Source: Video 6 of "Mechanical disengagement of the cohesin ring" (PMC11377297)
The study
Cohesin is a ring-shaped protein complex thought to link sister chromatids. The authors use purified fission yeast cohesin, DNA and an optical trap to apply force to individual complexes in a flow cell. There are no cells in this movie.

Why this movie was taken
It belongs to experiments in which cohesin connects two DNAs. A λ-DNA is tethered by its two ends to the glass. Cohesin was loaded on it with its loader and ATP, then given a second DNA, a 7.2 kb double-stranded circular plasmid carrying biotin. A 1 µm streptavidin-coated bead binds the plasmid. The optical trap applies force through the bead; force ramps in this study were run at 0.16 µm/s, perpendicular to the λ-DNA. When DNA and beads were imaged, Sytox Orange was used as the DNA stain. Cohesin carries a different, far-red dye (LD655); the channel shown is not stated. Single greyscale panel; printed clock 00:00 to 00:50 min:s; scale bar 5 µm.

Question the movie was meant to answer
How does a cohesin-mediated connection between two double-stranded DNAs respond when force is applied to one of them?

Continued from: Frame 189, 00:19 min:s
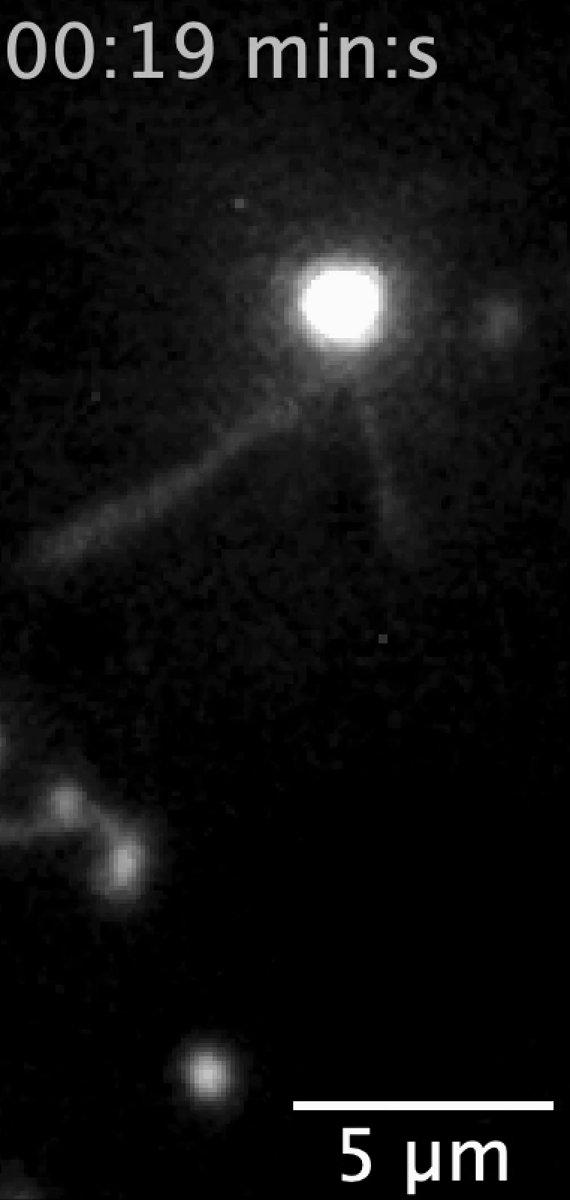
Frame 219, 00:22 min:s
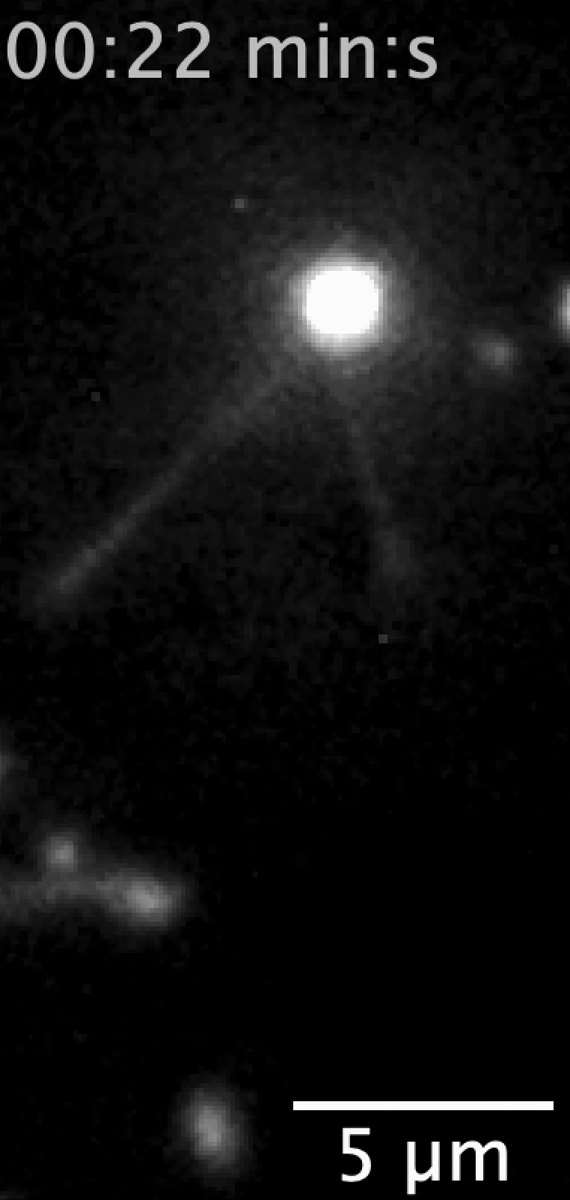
The cohesin-mediated link still holds as the ramp takes up more of the λ-DNA's slack and tension rises. The trapped bead stays put while the visible anchor, the shorter arm's end and unconnected DNAs move about 0.6-1.0 µm further in the ramp direction. The longer arm bows, kinks, then becomes thin and nearly straight by 00:21-00:22, as expected when load suppresses thermal bending. The neighbouring DNAs still coil and change shape.

Both arms lengthen, to about 8.2 and 5.6 µm from the bead's centre, so sliding of cohesin is not needed to explain the change. A small slip could still be hidden.

The straightened arms extrapolate to an apex near the bead's edge, so no stretched plasmid is visible between bead and λ-DNA. Measured to this apex, the path is roughly 12.5-13 µm, a little over three-quarters of contour length. If evenly shared, that suggests a few tenths of a piconewton, with no rupture visible.

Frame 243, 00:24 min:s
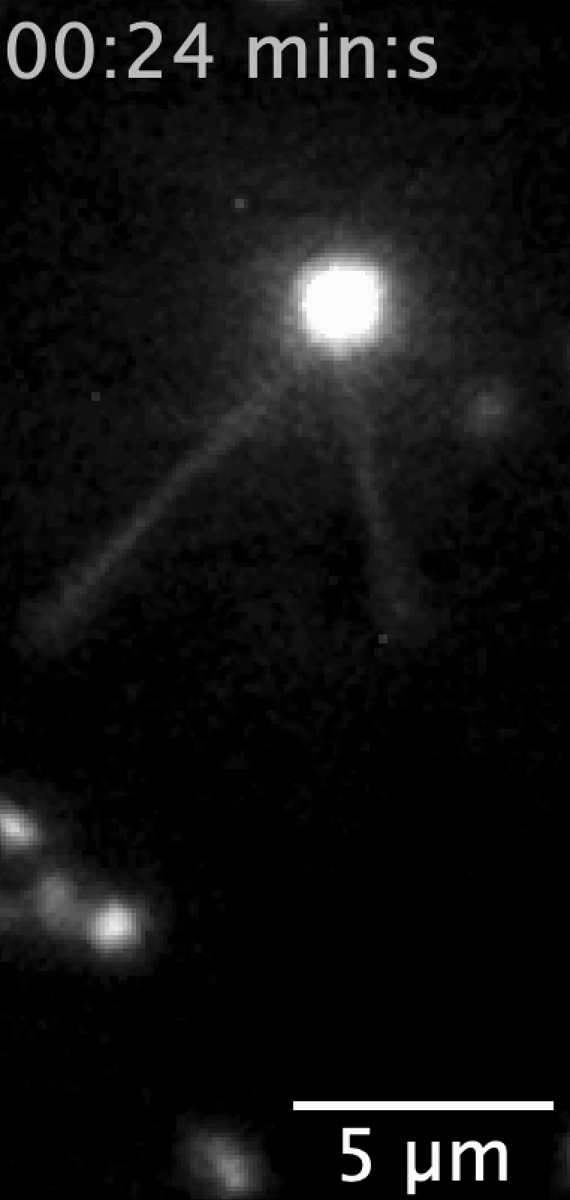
The cohesin-mediated link still holds, and it is now under sustained though modest load. The trap keeps the bead in place while both ends of the λ-DNA move another 0.6-0.9 µm away. Its arms stay thin and nearly straight throughout, with only a slight bow in the longer arm at 00:24, so this no longer looks like a passing fluctuation. Nearby unconnected DNA still changes freely, an extended coil condensing to a compact spot, so straightening is specific to the pulled molecule.

Both arms lengthen, to about 8.6 and 6.3 µm from the bead's centre. The shorter again gains more, as expected from its closer alignment with the pull, so sliding of cohesin is not required, though a small slip could be hidden.

From an apex near the bead's edge, the path is roughly 13-13.5 µm, just over 80% of contour length. If evenly shared, tension is probably 0.5-0.7 pN. Because the arms pull in similar directions, their forces add to about 1 pN on the link. No rupture is visible.

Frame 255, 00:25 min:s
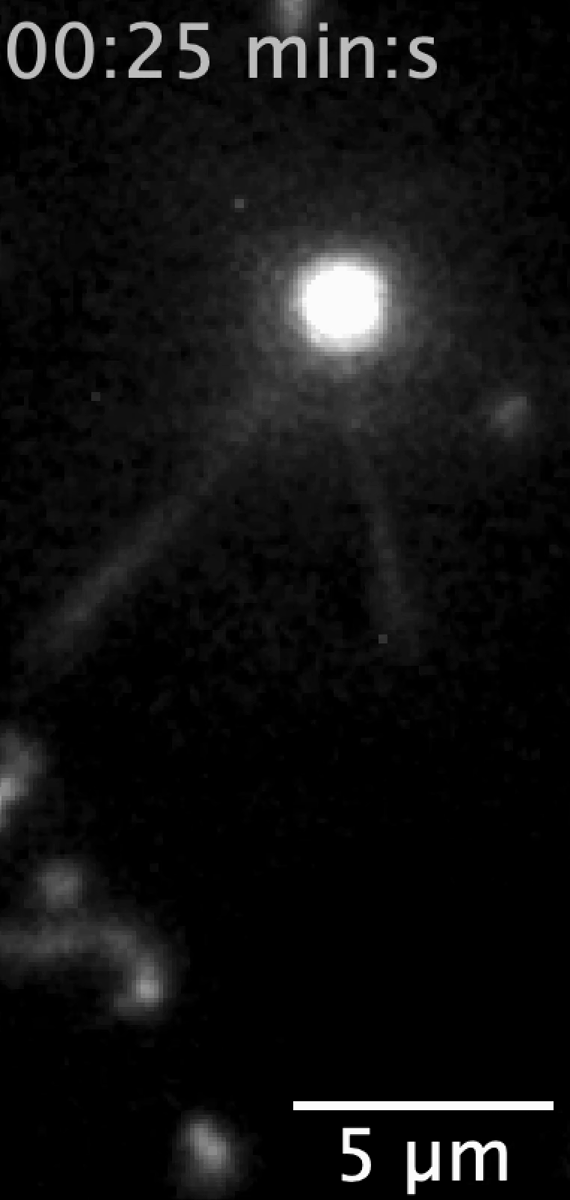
The cohesin-mediated link still holds as the ramp stretches the λ-DNA a little further. The bead stays in the trap, and both arms still converge near its edge. The fading arm ends now lie about 9.0 and 6.7 µm from the bead's centre, a combined gain of just under a micrometre. Unconnected DNAs move unevenly, some against the ramp, so thermal motion obscures any shared drift over this short step. One neighbour unfolds from a compact spot into a hooked coil, while the bridged DNA stays nearly straight under load.

The longer arm becomes dimmer and more diffuse, probably slightly defocused, but remains traceable. Nothing has ruptured; because the bead and anchors set the arm lengths, cohesin could slide a little without it showing. The path is about 14 µm, which for unstained DNA would imply roughly 1 pN per arm and nearly 2 pN on the link. If the stain is Sytox Orange, however, intercalation lengthens DNA (PMC4557362), so these force estimates may be too high.

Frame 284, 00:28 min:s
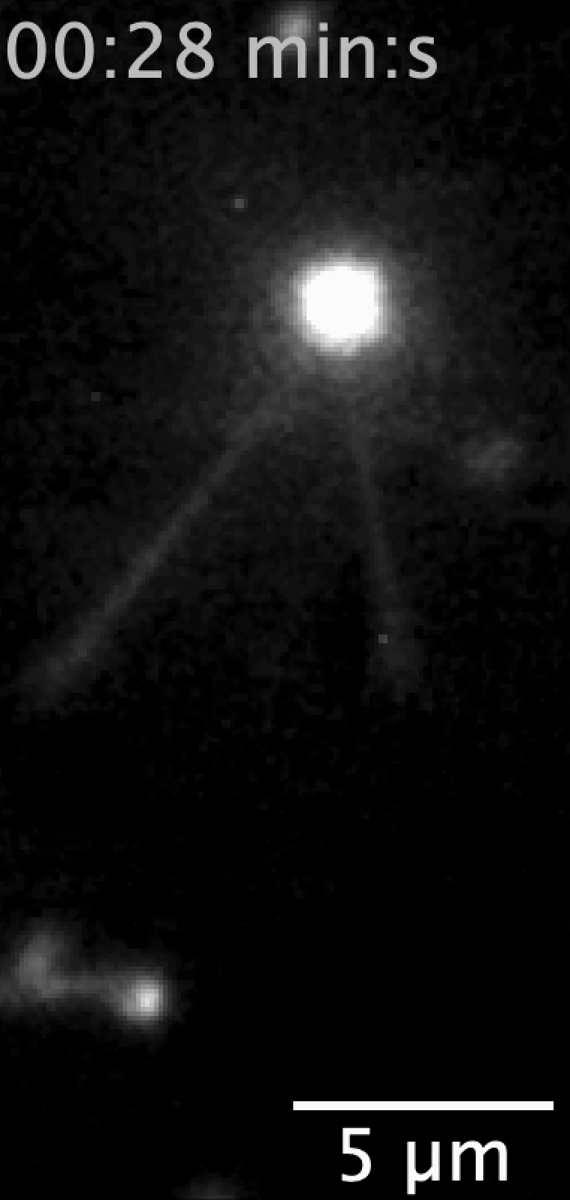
The cohesin-mediated link still holds, and the λ-DNA is now close to fully extended. The bead stays trapped while both arm ends and the spots nearest and farthest from the bead move about 0.3-0.9 µm further in the ramp direction. The longer arm regains definition, so its earlier dimming was not a break. Both arms remain straight and narrow, while an unconnected neighbour keeps coiling and uncoiling, so the load is specific to the bridged molecule.

The arms reach about 9.6 and 7.6 µm from the bead's centre, or roughly 16-16.5 µm from its edge, close to the unstained contour length. Tension should therefore be rising steeply, probably to several piconewtons or more, but blurred ends and stain-induced lengthening make any number unreliable.

Up to now both glass ends keep pace with the unconnected DNAs, so the anchors are holding as well as the link. With the apex held at the bead, sliding could redistribute DNA between the arms unseen, although neither arm goes slack and no rupture is visible.

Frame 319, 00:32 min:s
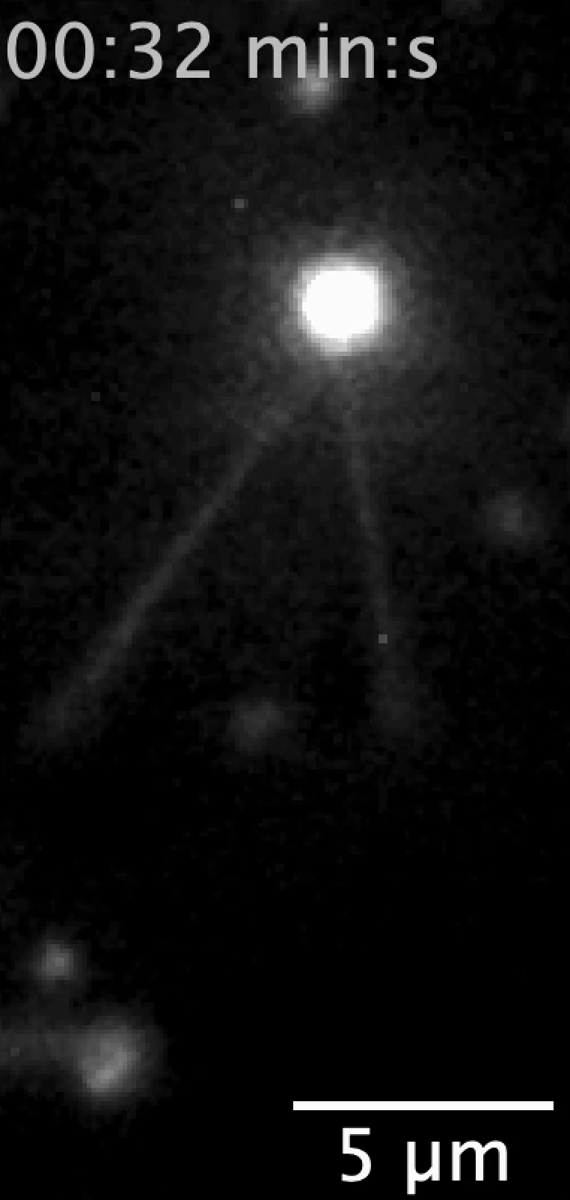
The cohesin-mediated link still holds, and the λ-DNA is now extended past its unstained contour length. The trap keeps the bead in place while both arm ends move roughly 0.8-0.9 µm further away, much as expected from the stage's steady 0.27 µm/s by the clock, which is faster than the stated ramp. The arms stay straight, reaching about 10.0 and 8.2 µm from the bead's centre, or some 17 µm in total from their apparent apex at its edge.

Exceeding 16.5 µm fits intercalating stain having lengthened the DNA, perhaps with some elastic stretching, although blurred ends leave the excess uncertain. The load is therefore sustained, but its size cannot be read from length alone. The bead shows no visible pull away from its trapped position; without the trap stiffness, this cannot be converted into force.

The faint body drifting near the longer arm, now between the two, is probably a separate DNA, since it leaves without deflecting that arm. Neither arm slackens or detaches, so there is no rupture; sliding remains unresolved.

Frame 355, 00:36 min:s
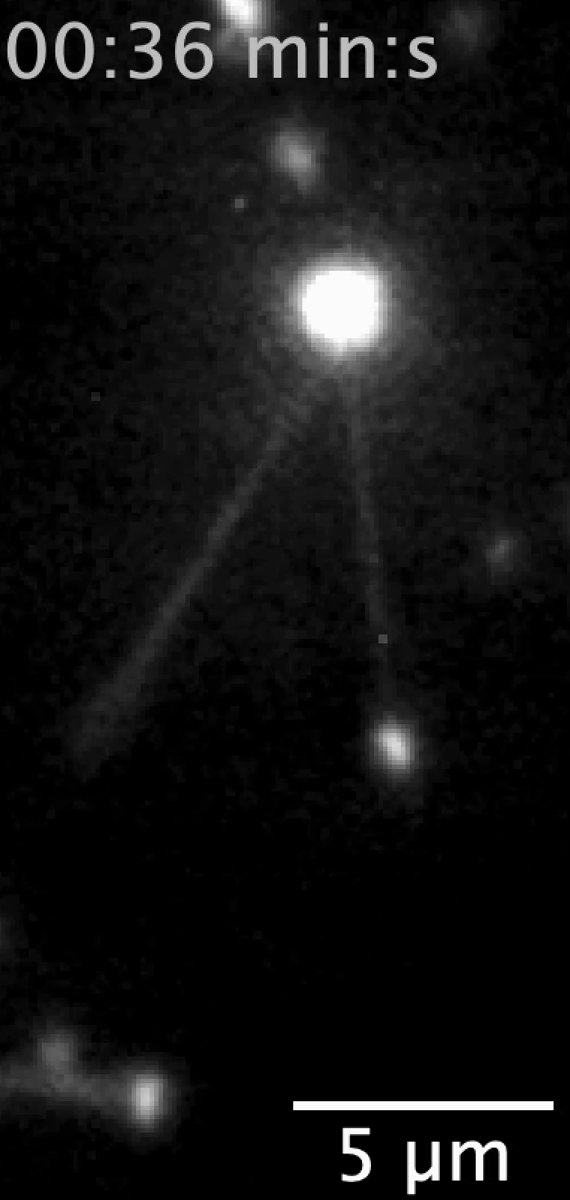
The cohesin-mediated link still holds, but the longer arm's hold on the glass has begun to yield. From about 00:32 that arm's far end stops keeping pace with the glass-anchored DNAs: they and the shorter arm's end move about 1 µm in the ramp direction, while it advances hardly at all and shifts about 0.8-1 µm sideways, toward the shorter arm. The longer arm swings about 5° toward the pulling direction and no longer lengthens, staying near 9.5-10 µm, and the two visible ends come from about 6.8 to 6.0 µm apart. The likeliest reading is that tension is dragging or peeling this end of the λ-DNA across the surface, since a fixed anchor cannot move this way.

The shorter arm keeps following its anchor, to about 9.3 µm. Both arms stay straight and converge at the bead's edge, so the plasmid is not visibly drawn out. The bead creeps perhaps 0.05 µm toward the anchors, as rising tension would cause, but similar wandering occurred earlier.

A compact DNA arrives at the shorter arm's far end by 00:36. It lies far from the bead-side link, so it is not evidence of cohesin sliding or rupture. Whether it binds there or merely passes is unclear.

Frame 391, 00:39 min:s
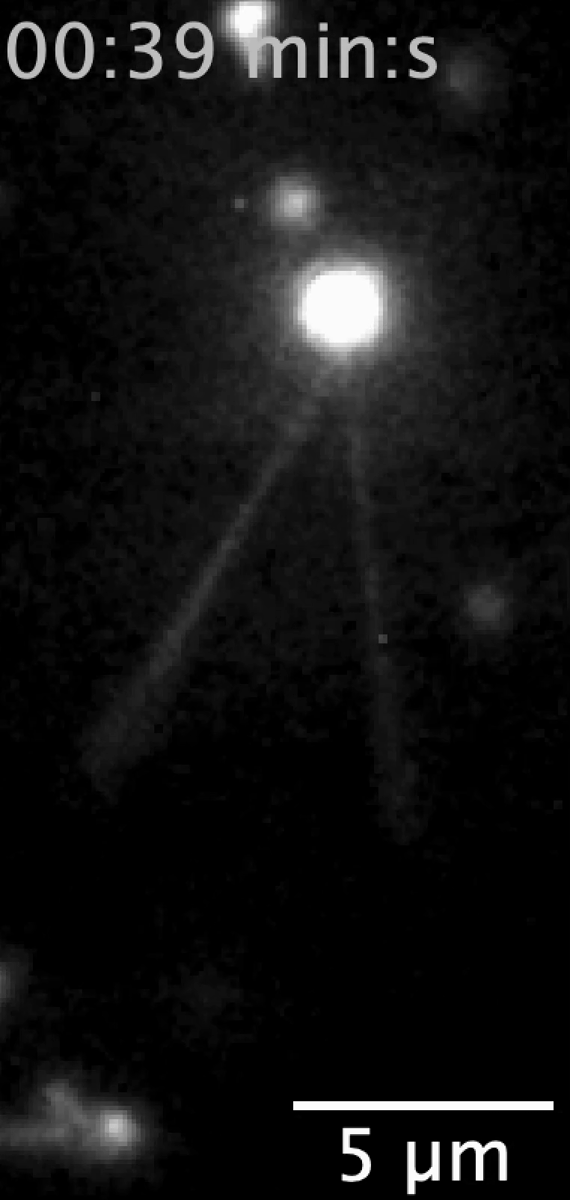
The cohesin-mediated link still holds as the trap stretches the λ-DNA further, while the longer arm's glass end continues to give way. The bead stays close to its trapped position as two unconnected DNAs near it and the shorter arm's anchor move about 1 µm in the ramp direction. The longer arm's end again fails to follow and keeps creeping sideways, so that arm stays about 10 µm long. Both arms remain straight and meet at the bead's edge, and the shorter one also reaches about 10.2 µm. The compact DNA moves off freely without deflecting that arm, so it was passing rather than bound.

The apparent path is about 19 µm, beyond the unstained contour length, which supports lengthening by an intercalating stain plus elastic strain under substantial load.

Since 00:28 the shorter arm has gained about a third and the longer little. Cohesin need not have slid to cause this: one anchor holds while the other yields. The fluorescence along the longer arm does not fall as the shorter arm lengthens, so nothing suggests DNA being fed across the link, although focus and stain uptake limit that test. Nothing at the bead has ruptured.

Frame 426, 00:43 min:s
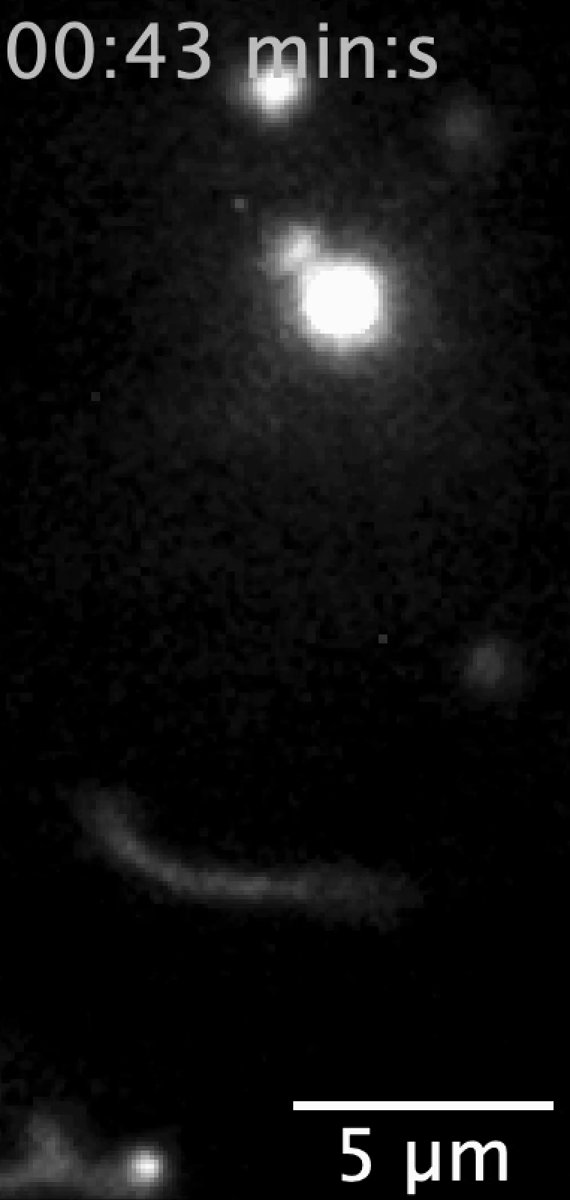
The link between the bead and the λ-DNA has failed. Between one exposure at 00:39 and the next at 00:40, about 0.6 s, both taut arms vanish from the bead and the λ-DNA recoils into one slack, bending strand between the former arm ends, still roughly 6 µm apart. This shows that the λ-DNA survived and is still tethered at both ends; had it snapped, two separate tethers would remain. The end that had been giving way moves with the stage again, so it has re-stuck or stopped slipping, but about 1.5-2 µm from its original place. Relief of tension would explain why it now holds.

The bead stays trapped but jumps about 0.1 µm away from the anchors, as expected when a pulling load vanishes. The anchored DNAs keep moving in the ramp direction, so the stage has not stopped.

Cohesin probably yielded, by its ring opening or its grip on one DNA failing. Plasmid breakage or loss of its biotin attachment would look similar, because neither plasmid nor cohesin is resolved. The abrupt loss argues against gradual sliding off an end. Passing bright patches on the slack strand are probably coiled DNA, not identifiable cohesin.

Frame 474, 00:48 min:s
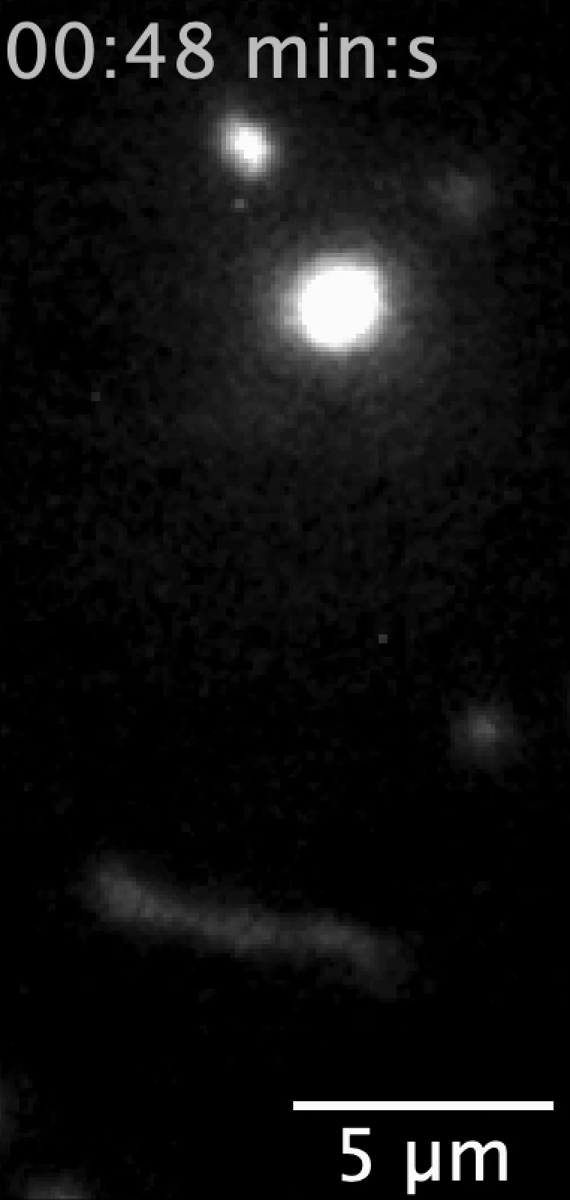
The λ-DNA remains released and slack, with no sign that the link re-forms. It alternates between nearly straight, bowed and S-shaped as thermal motion bends it, while its ends stay about 6 µm apart and both travel with the stage. The molecule is therefore still continuous and held at both ends, including the one that had slipped, and the failure lay in the connection to the bead.

The trap still holds the bead as the λ-DNA and unconnected neighbours move about 1.0-1.5 µm further in the ramp direction. The λ-DNA now lies about 12 µm from the bead, beyond the nearly 10 µm it spanned when last taut, so cohesin could hardly rejoin the two even if it remained competent to bind.

A DNA patch beside the bead sinks into its glare and is no longer distinct at 00:48. It keeps the same steady course past the bead as the other glass-anchored DNAs, so it is a neighbour being carried by and not the plasmid left on the bead. Whether cohesin opened, lost its grip or stayed on either DNA remains unresolved.

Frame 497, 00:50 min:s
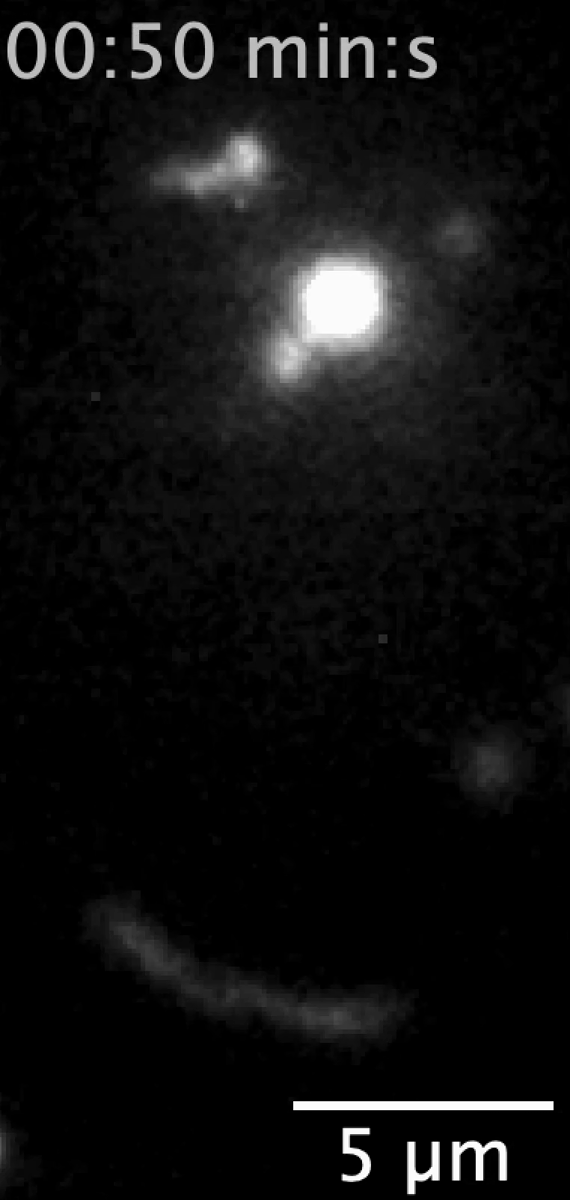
The link has not re-formed by the end of the movie. The λ-DNA still fluctuates freely between its glass attachments, which stay about 6 µm apart, and it finishes bowed away from the bead, so nothing is pulling it back. It now lies about 13 µm away, because the glass-anchored DNAs move another 0.7-0.9 µm past the trapped bead.

The DNA patch emerges from the bead's glare on the other side and reaches about 1.5 µm from its centre. It has kept pace with the stage all the way past the bead, which identifies it as a neighbouring glass-anchored DNA. The plasmid itself is still not resolved, so the frames do not show whether it remains on the bead.

Overall, the bridge carried a rising load, outlasting a partial failure of one of the λ-DNA's glass attachments, then gave way abruptly at about 00:40 while the λ-DNA survived. That fits a strong cohesin link, but whether cohesin opened or lost its grip, or the plasmid or its bead attachment failed, remains unresolved.

